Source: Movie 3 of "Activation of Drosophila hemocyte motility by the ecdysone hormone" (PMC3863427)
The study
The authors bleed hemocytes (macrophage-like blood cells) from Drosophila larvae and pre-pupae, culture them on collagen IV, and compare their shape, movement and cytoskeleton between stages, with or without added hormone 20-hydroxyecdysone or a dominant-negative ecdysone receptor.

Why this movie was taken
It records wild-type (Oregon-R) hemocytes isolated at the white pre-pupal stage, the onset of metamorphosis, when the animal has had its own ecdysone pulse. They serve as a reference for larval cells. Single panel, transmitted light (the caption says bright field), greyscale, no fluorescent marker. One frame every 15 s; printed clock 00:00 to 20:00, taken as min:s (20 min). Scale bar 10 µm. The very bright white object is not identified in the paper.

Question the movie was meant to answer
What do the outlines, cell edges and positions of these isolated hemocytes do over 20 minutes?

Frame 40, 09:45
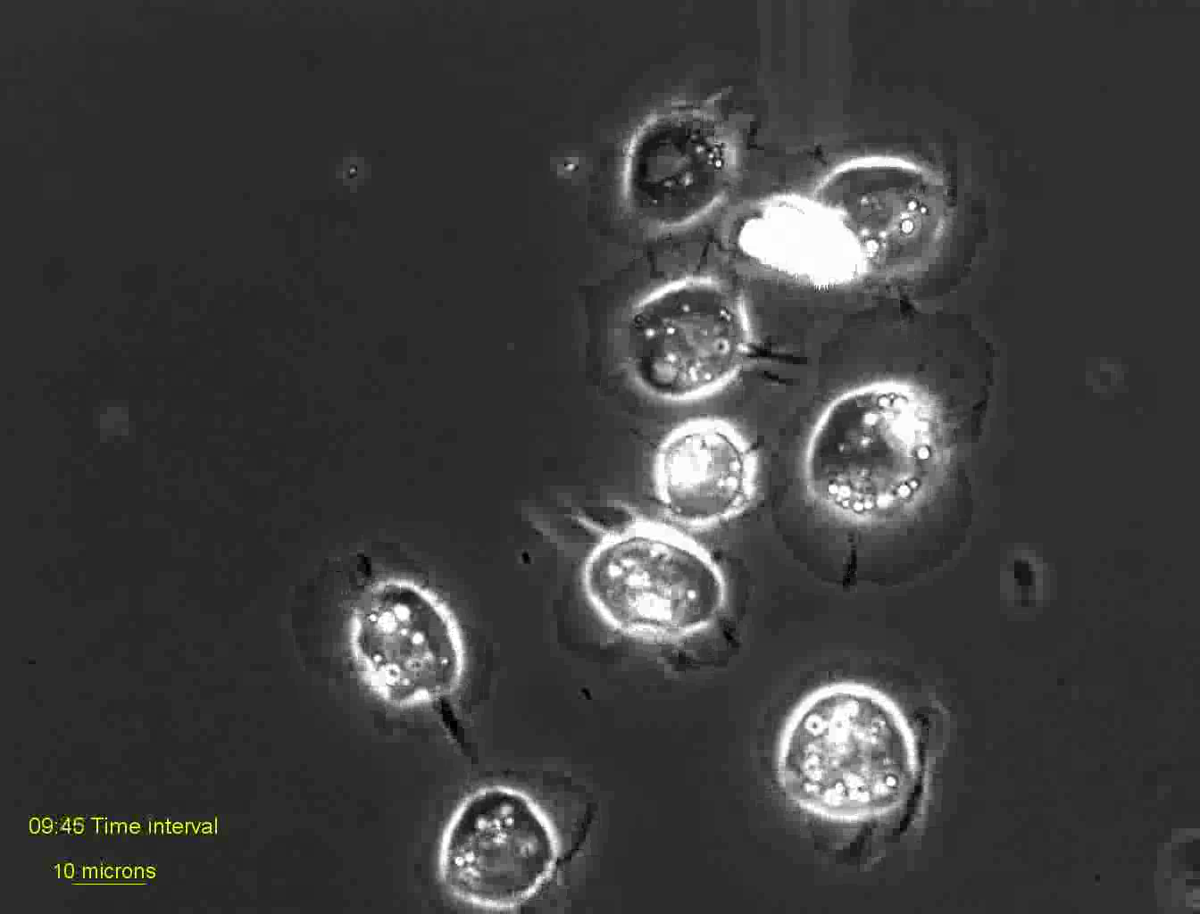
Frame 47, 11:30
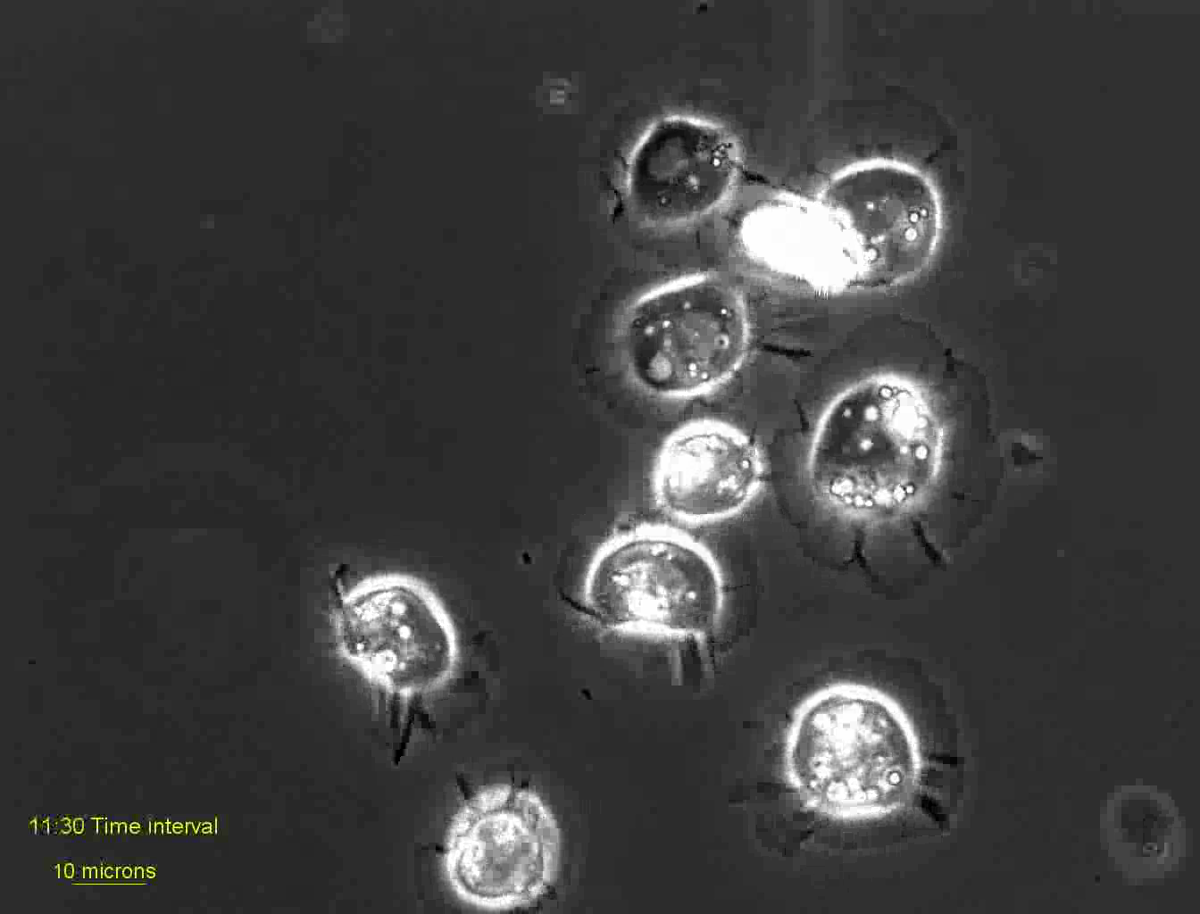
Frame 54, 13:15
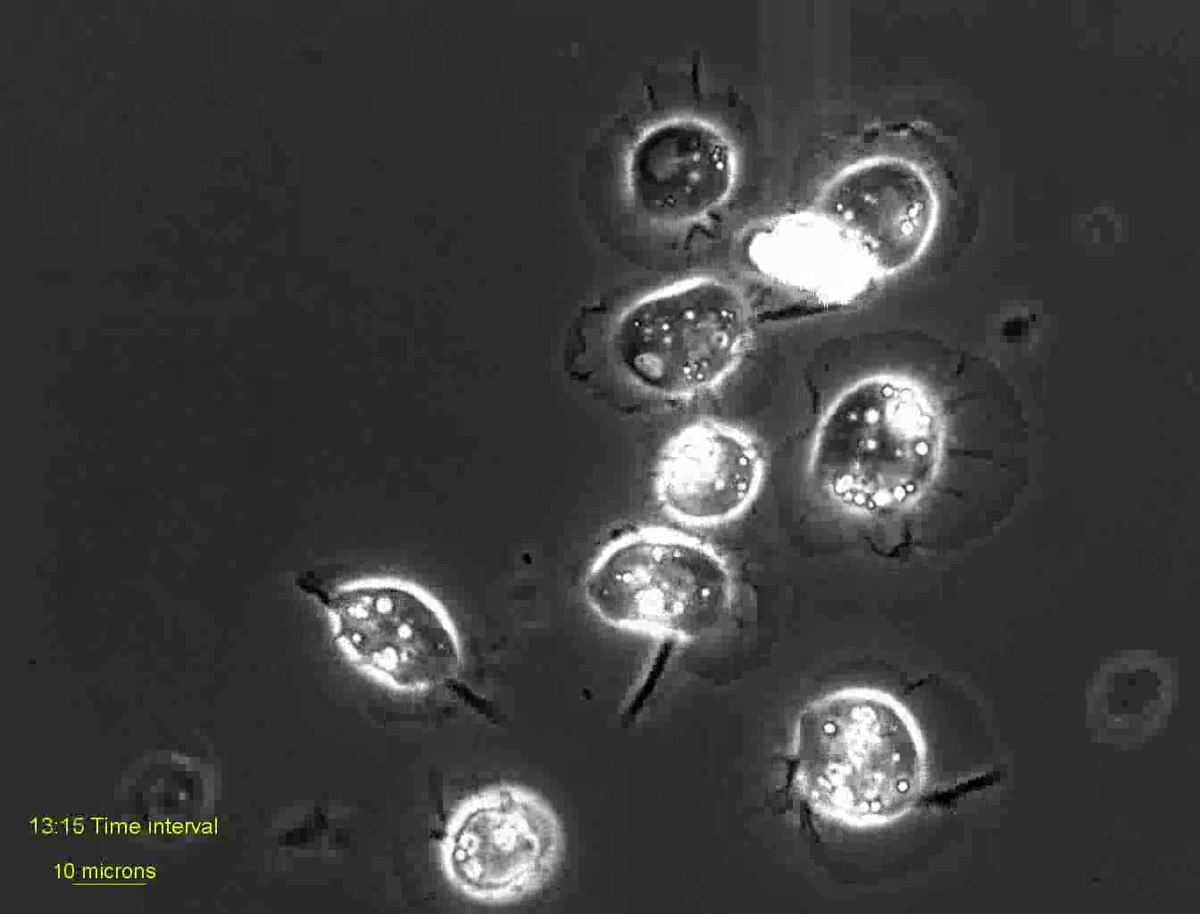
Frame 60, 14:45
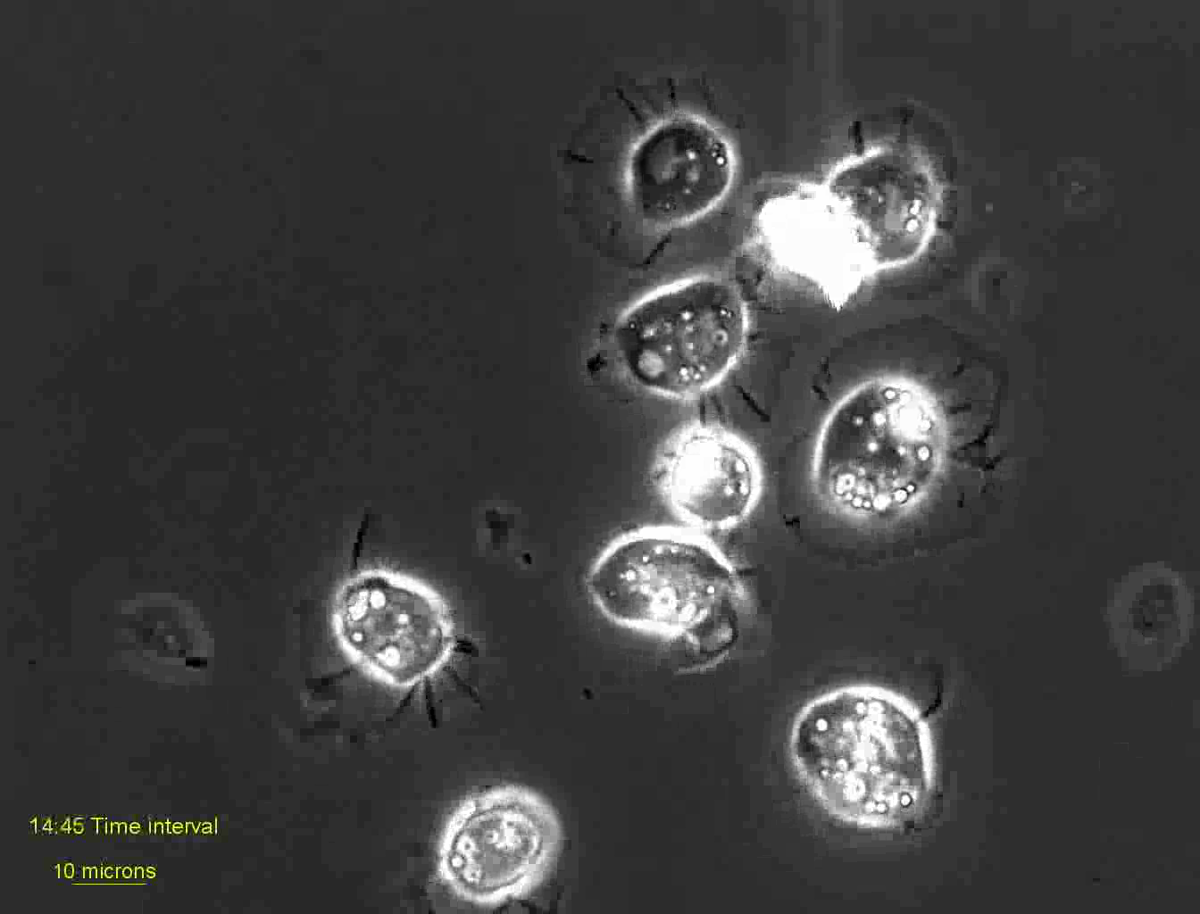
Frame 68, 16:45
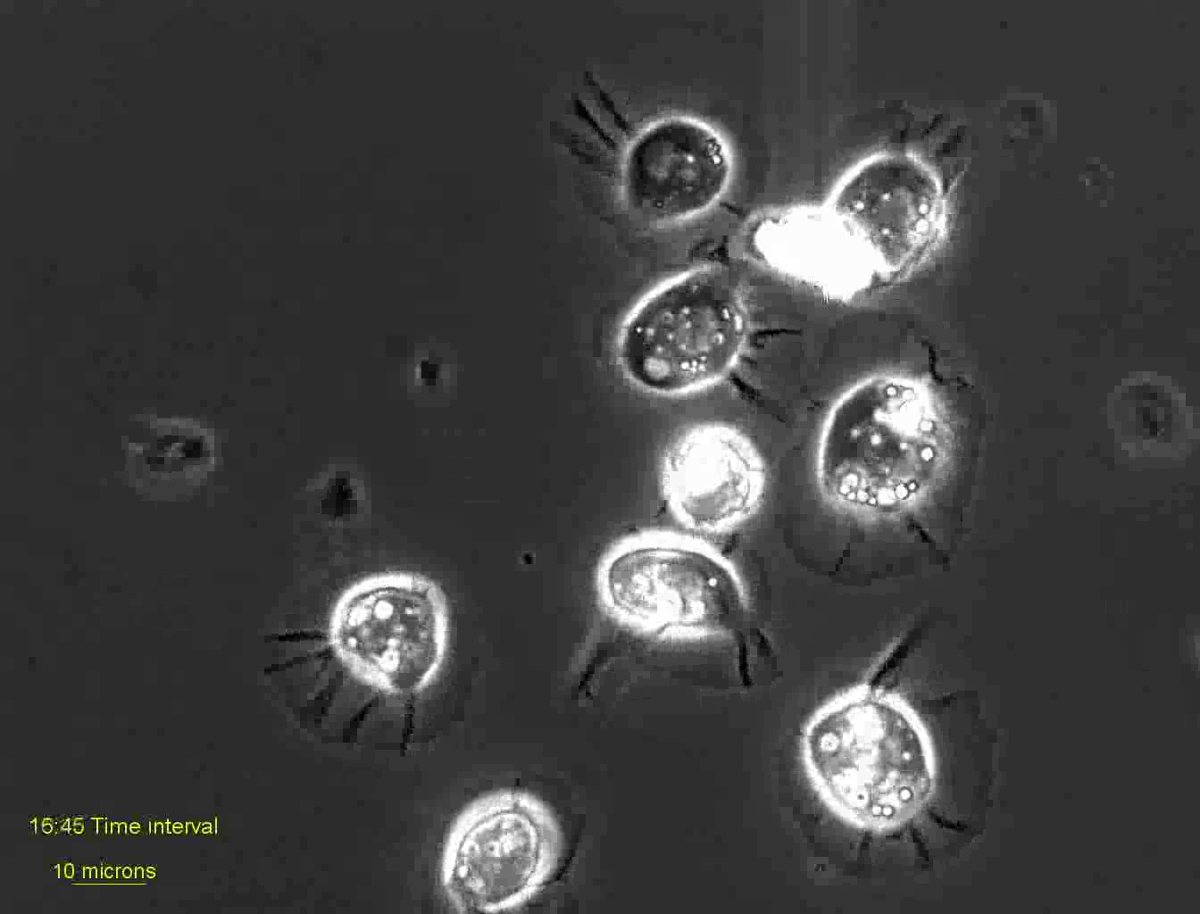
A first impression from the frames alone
Life cycle of lamella: sheet to parallel folds to one rod to abrupt loss. Seen: several separate dark strands converge into single thick rods in three cells around frames 51-54, and the rods of the lower-right and central oval cells are gone or reduced to a stub by frame 58. Similar bundling recurs in the lower-right cell (frames 62-67) and the upper-left cell (frames 65-74). Inference: many spikes look like buckled sheet zipped together laterally by contraction or membrane adhesion, not filopodia built outward from the tip. The repeated order suggests a stereotyped retraction programme that the background does not mention.

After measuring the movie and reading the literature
Fly blood cell spikes merge, then retract
In cultured fly blood cells, neighbouring spikes at the cell edge sometimes slide sideways, join into one thicker rod and then pull back, which resembles the already known joining of actin bundles, though this unlabelled movie cannot show what the spikes are made of.

The tests that would settle the mechanism (actin, membrane and myosin labels, faster filming, Fascin, Ena or myosin loss) cannot be run on this unlabelled 15 s movie. What follows is shown for behaviour and inferred for cause.

Hemocytes taken at the onset of metamorphosis spread a thin sheet and throw out dark radial spikes. The first reader saw spikes gather into rods and vanish, and proposed a buckling sheet zipped up in a fixed retraction programme.

The gathering is real in 4 clear events in 3 cells. Central-cell strands at frames 49-51 are one rod at 53 and gone at 59. Four lower-right peaks at frame 47 are one at 50, with a remnant at 55. The upper-left cell repeats it at 65-74, and the central cell shows it earliest, at frames 2-21. Two further events are weaker. Compression keyframes exaggerate some steps but do not explain them.

A fixed programme is not supported. Across four cells 24 of 89 tracks end beside a survivor, against 93 of 656 mid-life points and 9 of 91 starts. Joining is thus more common than chance, mainly in two cells, yet most strands do not end that way; the tracker is unvalidated and the effect weakens with wider windows.

Folding is neither shown nor excluded. Against it, the central rod grows from 7.6 to 15.7 um while joining, and the sheet beside the lower-right rod advances from 13.6 to 16.2 um before the lamella collapses. For it, the early event begins as a folded flap, and the upper-left sheet edge fades as strands converge. Tip-first zipping, the published signature, is clear in 1 of 4 events; the upper-left fan instead closes at its base. I put actin-bundle coalescence at about 60% and folding at 25%.

One of five other movies opened, s7, shows the same sequence. s6 shows a rod without a clear merge, and s3, s8 and s10 show no such cycle in sampled frames, weakly given their resolution.

The source paper reports protrusion, retraction and ruffling, but no merging in the text read, in Figs 1-4 or in the supplement. The nearest known result is zipper-like coalescence of Ena-capped Fascin bundles in fly embryonic macrophages; fibroblast bundles also collide and fuse. What is new is the setting, plus an untested possibility that joining sometimes precedes dismantling of a protrusion.

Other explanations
(1) Buckled or folded sheet gathered by contraction or membrane adhesion (reader's view), about 25%. Test needed: doubled membrane, myosin block; cannot be run here. For: folded flap becomes a bundle; upper-left sheet edge near 16 um at 62-64 is undetected at 65-72 as strands converge (faint edge); upper-left joins base-first. Against: central mid lengthening and lower-right sheet advance.
(2) Retraction fibres, about 10%. Test: follow the sheet edge around each rod, partly done. For: thread left at 19-21. Against: rods extend before withdrawal and swing sideways.
(3) Compression or focus artefact, about 5%. Test: compare with keyframes, done. For: jumps every 12 frames, defocused bright strands. Against: joins at 49-53 and 65-72 span frames between keyframes in different cells.
(4) Fixed retraction programme: test done and came out against. Only 24/89 tracks end beside a survivor, with 14% expected from mid-life points; 19 pairs open; loss ranges from stub retraction to whole-lamella collapse.

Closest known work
Nearest: PMC6432709 (Ena in Drosophila macrophages, 2019; opened, keyword passages). Ena-capped, Fascin-decorated bundles touch and coalesce from caps downwards like a zipper, 4.73 events/min in controls and 0.01 in ena mutants. Same: sideways joining in fly macrophages, tip-first closure in 1 of our 4 events. Differs: embryonic, in vivo, labelled, advancing lamellipods; passages read do not describe a thick rod followed by lamella loss. Left as new: the same kind of joining in cultured pre-pupal cells, and rod or lamella loss afterwards.
PMC7296148 (actin bundle dynamics, 2020; opened, keyword passages): fibroblast filopodia drift, collide and zip; fused bundles buckle; actin folds described. Differs in cell and scale.
PMC4167701 (filopodia adhesions and lamellipodial cycles, 2014): not opened, abstract opening only.
PMC3863427 (source; opened): protrusion, retraction, ruffling only.

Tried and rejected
Angular kymographs: outline fits fail beside neighbours and the bright object, so only sectors of four cells were counted. Rod-length tracer: saturates near 17.5 um in central early and jumps between strands in lower-right and upper-left; only central mid lengths are relied on. Sheet edge below the lower-right rod and the frame-49 value above it (20.7 um) hit limits and were dropped. The zipper test used fixed hand-set axes and picks up halo ridges near the base; only central early gives a consistent pattern. A general tip-first zipper was therefore rejected as a claim for all events. Comparing rates across movies was rejected because scale and contrast differ.

